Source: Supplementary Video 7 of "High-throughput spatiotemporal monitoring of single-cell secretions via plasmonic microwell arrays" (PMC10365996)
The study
The authors built a label-free imaging chip, a gold film with nanohole arrays carrying open PDMS microwells, to follow proteins released by many single cells while also watching each cell's shape and position. The hybridomas are clonal mouse cells (anti-CD45.1) engineered to make IgG antibody.

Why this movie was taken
It comes from an independent experiment with a denser array (wells 100 µm in diameter) and faster imaging, one image every 2 min. It is the optical view of one cell in one well; a separate movie shows its secretion map. There is no fluorescent marker: the grey image is light transmitted through the gold nanohole film (near-infrared LED, 20x objective). The large ring is taken to be the microwell. The yellow line is the cell boundary drawn by the machine-learning tracking, not a stain. No inhibitor treatment is mentioned for this cell. Single panel; the printed clock runs from 0 to 82 min. No scale bar.

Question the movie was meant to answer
What do the cell's position, shape and outline do over this period, when filmed at short intervals in a smaller well?

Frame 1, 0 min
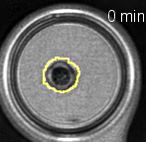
A single hybridoma sits alone in its microwell. It is a fusion of an antibody-producing B cell with a myeloma cell, so it divides indefinitely while making one IgG, here against CD45.1. Such cells normally assemble heavy and light chains in an extensive rough ER, pass the antibody through the Golgi and release it continuously in vesicles that fuse with the plasma membrane. IgG that leaves the cell can bind the gold nanohole film around it, which the companion movie maps; none of it is visible here. This view asks what the secreting cell itself does meanwhile: whether it crawls, changes shape, grows, divides or dies.

At the start the cell is nearly circular, off-centre and clear of the wall, with no evident protrusion or leading edge. That suggests a loosely attached, unpolarised cell, as is usual for hybridomas, which grow largely in suspension. Its dark, grainy centre is ringed by a paler band and a dark rim; this could be nucleus and cytoplasm, but defocus fringes around a round cell would look similar. The tracked outline lies slightly outside the rim, so its small steps are probably segmentation rather than membrane ruffles. Roundness alone cannot distinguish a resting cell from one preparing to divide.

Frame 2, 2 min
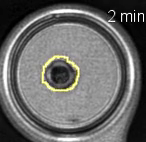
The hybridoma has shifted slightly, by roughly 1 µm if the ring is the 100 µm well, without changing overall size or its rounded form. Core and rim moved together while the well stayed fixed, so this is movement of the cell rather than of the stage. With no protrusion or tail, there is no sign of crawling. A free sphere of this size could wander that far or farther by thermal motion in 2 min, so a loosely held cell being jostled by fluid is enough to explain it.

The core's fine texture also differs, with a paler patch now on one side. The cell may have rolled, or its organelles may have rearranged, but a small focus change could do the same. On that scale the core alone is about 14-18 µm, a plausible hybridoma, so the surrounding bands, and the outline drawn around them, may largely follow diffraction fringes rather than cytoplasm.

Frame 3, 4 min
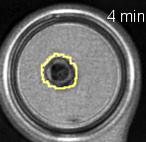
The hybridoma has moved again, by about 2-3 µm if the ring is the 100 µm well, and remains well clear of the wall. Core and surrounding bands travel together, so the whole cell is displaced rather than its contents shifting inside a fixed boundary. Free thermal motion near a surface could still account for a step this size, as could gentle flow. Slow crawling would also fit the speed, but the cell shows no clear leading protrusion, and one step cannot show persistence.

The core keeps its size, giving no sign of swelling, shrinkage or division. Its mottling has rearranged again and the pale patch is less distinct, which fits rolling of a weakly held cell better than an ordered change such as chromosome alignment, though focus remains an alternative. The outer band looks slightly more angular, with a blunt corner on the trailing side. This could be mild cortical deformation, but a tilted cell with altered fringes would look alike.

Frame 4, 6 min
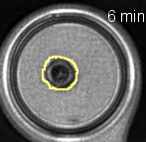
The hybridoma partly reverses, stepping back about 1-1.5 µm (if the ring is the 100 µm well) towards where it came from. Core and bands again move together. A polarised, crawling lymphoid cell would usually hold its heading for longer, so a reversal without a leading edge fits passive jostling of a loosely held cell, by thermal motion or fluid, better than migration. It is still only one turn.

The cell's appearance changes too: the core gains a pale central spot, the surrounding pale band fades on one side, and the blunt trailing corner seen at 4 min largely smooths away. The fringes of the fixed well wall change all the way round in the same image, far more than in the earlier steps, so the focus has shifted. These changes therefore cannot be taken as rolling, organelle movement or cortical relaxation, although any of these could be hidden beneath the shift.

The core keeps its size and shows no furrow, swelling or blebbing, and so no visible sign of cytokinesis or death. Antibody release could continue unchanged without altering this view.

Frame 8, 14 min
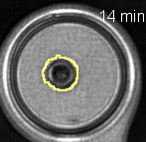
The hybridoma has largely stopped wandering. It ends only about 1-1.5 µm from its 6 min position if the ring is the 100 µm well, with small steps in between. A free sphere of this size near a surface would typically diffuse several micrometres in 8 min, so the earlier suggestion that it is freely jostled now looks less likely. Weak contact with the floor probably restrains it, through nonspecific sticking or a few adhesion molecules. It shows no flattening that would indicate spreading.

A pale area stays near or slightly off the core's centre throughout, varying in sharpness, which argues against substantial rolling; modest organelle movement or focus drift could explain the variation. The cell stays round, and its core neither enlarges nor elongates. A small nub appears in the tracked outline by 12 min, but no clear membrane protrusion underlies it, so it is probably a segmentation effect. The cell still shows no visible sign of polarised migration, division or death.

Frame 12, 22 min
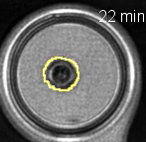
The hybridoma stays put, ending within about 1 µm of its 14 min position if the ring is the 100 µm well. Its small steps add up to no net travel, which strengthens the case for restraint by the floor. A pale patch also keeps to the same part of the core, so the cell is not tumbling either. A few weak contacts could hold it this way without the integrin-driven spreading that would flatten it. The finer dark mottling still shifts between images, perhaps as organelles move inside a cell that is itself still, although focus and noise could contribute.

The nub seen at 14 min is gone by 16 min with no matching change in the cell, supporting a segmentation error. The outline stays flattened on one side and is slightly more angular by 22 min, but the core beneath remains round and constant in size. Mild cortical tension or uneven fringes could explain this; the cell shows no furrow, blebs or tail.

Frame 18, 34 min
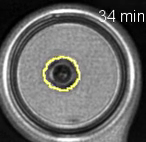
The hybridoma remains parked, ending less than about 1 µm from its 22 min position if the ring is the 100 µm well. Since 6 min, however, many tiny steps have added up to a slow creep of about 2 µm away from the nearer wall, most of it over by 18 min. The cell therefore probably settled onto its contacts rather than stopping at once. Its pale central patch keeps its place, so the restraint has now lasted some 20 min without the cell spreading, as expected if a few weak contacts hold it while its cortex stays tense enough to keep it round.

The surrounding band is brighter on the side facing the nearer wall, and the dark rim reaches slightly farther that way. Neither began here: the bright side has been present since the first image, and the longer rim since about 10 min. Other hybridomas in this study are brightest towards much the same image directions although their nearer wall lies on the opposite side, so the brightness is probably a property of the illumination rather than a cortical bulge or polarity.

The core neither elongates nor furrows. Mitosis averaged about 45 min across several human and mouse lines (PMC5077699), so a cell already rounded for division at the start becomes less likely, though not excluded.

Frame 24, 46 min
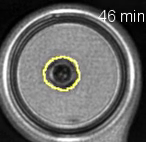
The hybridoma stays parked and rounded, with no net travel that stands out from frame-to-frame jitter (well under 1 µm if the ring is the 100 µm well). The slow creep has ended too. A free cell of this size would probably diffuse several micrometres in 12 min, so its weak hold on the floor persists, now for about 30 min, still without visible spreading.

The bright-sided band and the slightly longer rim beside it neither grow nor pull the cell along, as expected of an optical asymmetry rather than an active bulge. A corner in the tracked outline at 36-38 min soon fades with no matching protrusion, so it is probably segmentation.

The core keeps its size and central pale patch, with only slight changes in mottling. With no elongation or furrow by 46 min, division already under way at the start is less likely still. Stillness alone cannot show whether the cell is secreting, but it shows no blebbing or shrinkage to suggest death.

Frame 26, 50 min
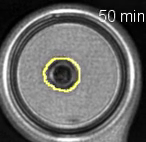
The hybridoma stays parked to 48 min, then shifts by about 1 µm by 50 min (if the ring is the 100 µm well), its largest single step since 6 min. Core and bands move together while the well stays still, so the cell probably rocked or slipped on weak contacts. One step this small does not indicate detachment or crawling.

The clearer change is inside: the pale central patch, which had kept its place for over half an hour, dims within the same 2 min and leaves the core more evenly dark. The well wall is unchanged, so a general focus shift like that at 6 min is not the cause. A slight tilt, roll or lift of the cell as it slipped would explain both changes; organelles rearranging within it remain possible.

The bright-sided band stays where it was, but it cannot rule out a roll, because it probably comes from the illumination and would not turn with the cell. The core keeps its size and roundness, so its darkening alone is not evidence of chromosome condensation or dying. The outline turns more angular without a matching protrusion, probably from segmentation.

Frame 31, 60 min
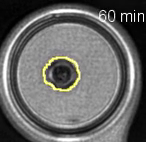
The hybridoma keeps its hold but does not stay exactly where it slipped to: by 60 min it has given back about half of the 50 min shift, within 1 µm if the ring is the 100 µm well. Its steps between images are also roughly twice those before 48 min. The slip was therefore not the start of detachment or crawling, but it may have left the cell on slightly looser contacts.

The core stays darker after losing its central pale patch, even as the cell returns part of the way. The change was thus more than a one-image flicker and does not simply follow position. From about 56 min a small pale speck shows off-centre instead. A slight lasting tilt or roll of the cell could do this, as could organelles or vesicles settling into a new arrangement; without a marker these cannot be told apart.

By 60 min the tracked outline pinches in on both sides of the bright-sided band, leaving a blunt lobe towards the nearer wall. The dark rim there is no longer than before and the core does not deform, so this is probably segmentation over uneven fringes. The notches do not cut into the core, so they are not a cleavage furrow.

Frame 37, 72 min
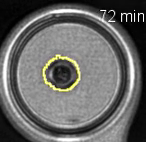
The hybridoma stays parked and rounded, and its net travel since 60 min is well under 1 µm if the ring is the 100 µm well. Between 66 and 70 min it does make a brief excursion of about 1 µm, most of it undone by 72 min. Moving out and back like this suggests a cell rocking on weak, slightly yielding contacts rather than one letting go or crawling. The hold has now lasted about an hour without visible spreading or polarisation.

The off-centre pale speck brightens during the excursion and fades again as the cell returns, while staying on the same side of the core. Part of its variation is therefore probably tilt of the whole cell rather than organelles moving.

The blunt lobe outlined at 60 min largely disappears by 62 min while the cell beneath looks the same, which supports segmentation rather than a cortical bulge. A small nub on another side comes and goes at nearly the same place. No resolved protrusion underlies it, although a very thin process could escape detection.

The constant core size does not mean growth has stopped: hybridomas commonly double in roughly a day, and an hour's growth would widen the cell by only 1-2%.

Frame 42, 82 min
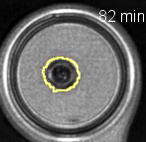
The hybridoma ends the movie still parked and rounded, with no net travel beyond about half a micrometre since 72 min (if the ring is the 100 µm well), and its steps have become small again. After drifting a few micrometres in the first minutes, it has stayed almost in place for over an hour, most simply through weak floor contacts without visible spreading.

The pale speck keeps to the same side of the core and sharpens from about 78 min, which argues against continued rolling; organelles shifting slightly, or a small tilt, could sharpen it. The outline's small nub flickers on and off, then a corner appears elsewhere at 82 min, with no resolved protrusion beneath either, so segmentation remains likelier than membrane activity.

The core neither elongates nor furrows over 82 min, making mitosis at the start very unlikely. A cell doubling about daily would usually not divide in so short a window. It shows no blebbing or shrinkage, unlike the apoptotic cell filmed in this study, whose body breaks into blebs. The companion map, which matches this cell in timing and position, shows signal all but encircling it by now, with a weaker stretch on one flank. The cell has therefore probably been secreting while it sits still.

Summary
A hybridoma combines a B cell's antibody-making machinery with a myeloma cell's unlimited growth. Such cells normally assemble IgG in the rough ER and release it continuously through the Golgi and secretory vesicles. They need neither attachment nor polarity to do so. This view does not show release, but the companion map, which matches this cell in timing and position, shows signal building up around it, so it probably secreted while round and nearly still.

From 0 to 4 min the cell drifted in steps of roughly 1-3 µm (if the ring is the 100 µm well), then partly reversed by 6 min, without a leading edge or tail. It crept about 2 µm farther by 34 min, most of it by 18 min, and stayed within about 1-2 µm until 82 min. Weak floor contacts probably held it while cortical tension kept it round. At 48-50 min it slipped about 1 µm and its pale central patch dimmed; it then moved part of the way back and rocked a little more than before, including an out-and-back excursion at 66-72 min. An off-centre speck showed from about 56 min. Its core never visibly enlarged, elongated, furrowed or blebbed, so division or overt death was not seen.

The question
The movie answers this partly. Position is clear: the cell drifts and turns back briefly (0-6 min), then stays nearly parked, clear of the wall, ending only about 1-2 µm from its start if the ring is the 100 µm well (compare 0, 4, 6, 34 and 82 min). Overall shape is also clear: the cell stays rounded and similar in size, without visible spreading, sustained polarity or division. Outline detail is not resolved. Corners, notches and nubs come and go (0, 6, 50, 60 and 82 min) without matching protrusions, so most are probably segmentation over diffraction fringes. The 2 min interval exposes their brevity, and also the reversal and the short excursions, which sparser imaging could miss. Other hybridomas in larger wells also stay round and nearly in place for hours, so parking need not depend on the smaller well, though so few cells cannot settle it.

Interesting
First, the cell changes from drifting to nearly fixed between 6 and about 18 min. It may have formed weak nonspecific contacts, or early flow may have died away. Hybridomas can also carry IgG on their surface (PMC4552657), which might tether them if the chip carries a molecule that captures it. I am fairly sure of the slowing, but not of its cause. Interference reflection imaging, gentle flow, surfaces without capture molecules and tracer beads could separate these.

Second, the pale patch dims during the 48-50 min slip while the well wall is unchanged, and it stays dim as the cell moves part of the way back. The cell may have tilted or rolled, or its nucleus, ER or vesicles may have rearranged. The change itself is well supported and its meaning uncertain. The change in the core at 6 min is different: the wall fringes changed all round, so that one is largely focus. Organelle dyes with focal stacks would test the later event.

Third, stillness does not make the secretion pattern even. The companion map builds mainly after about 22 min, first more strongly on the side away from the nearer wall; the wall-facing side catches up later and one flank stays weak. In an IgM hybridoma, early release was lopsided towards the Golgi and later became symmetric (PMC12021086), so an internal bias is possible here, but this is a low-confidence guess. A brief map signal at 4-6 min lies on the side the cell had just left, so it may reflect movement rather than release. The bright-sided band is no guide to polarity: it is present from 0 min, and other hybridomas show a similarly placed one regardless of the nearer wall. A Golgi dye with the secretion map, and a non-secreting control cell, would test the bias.

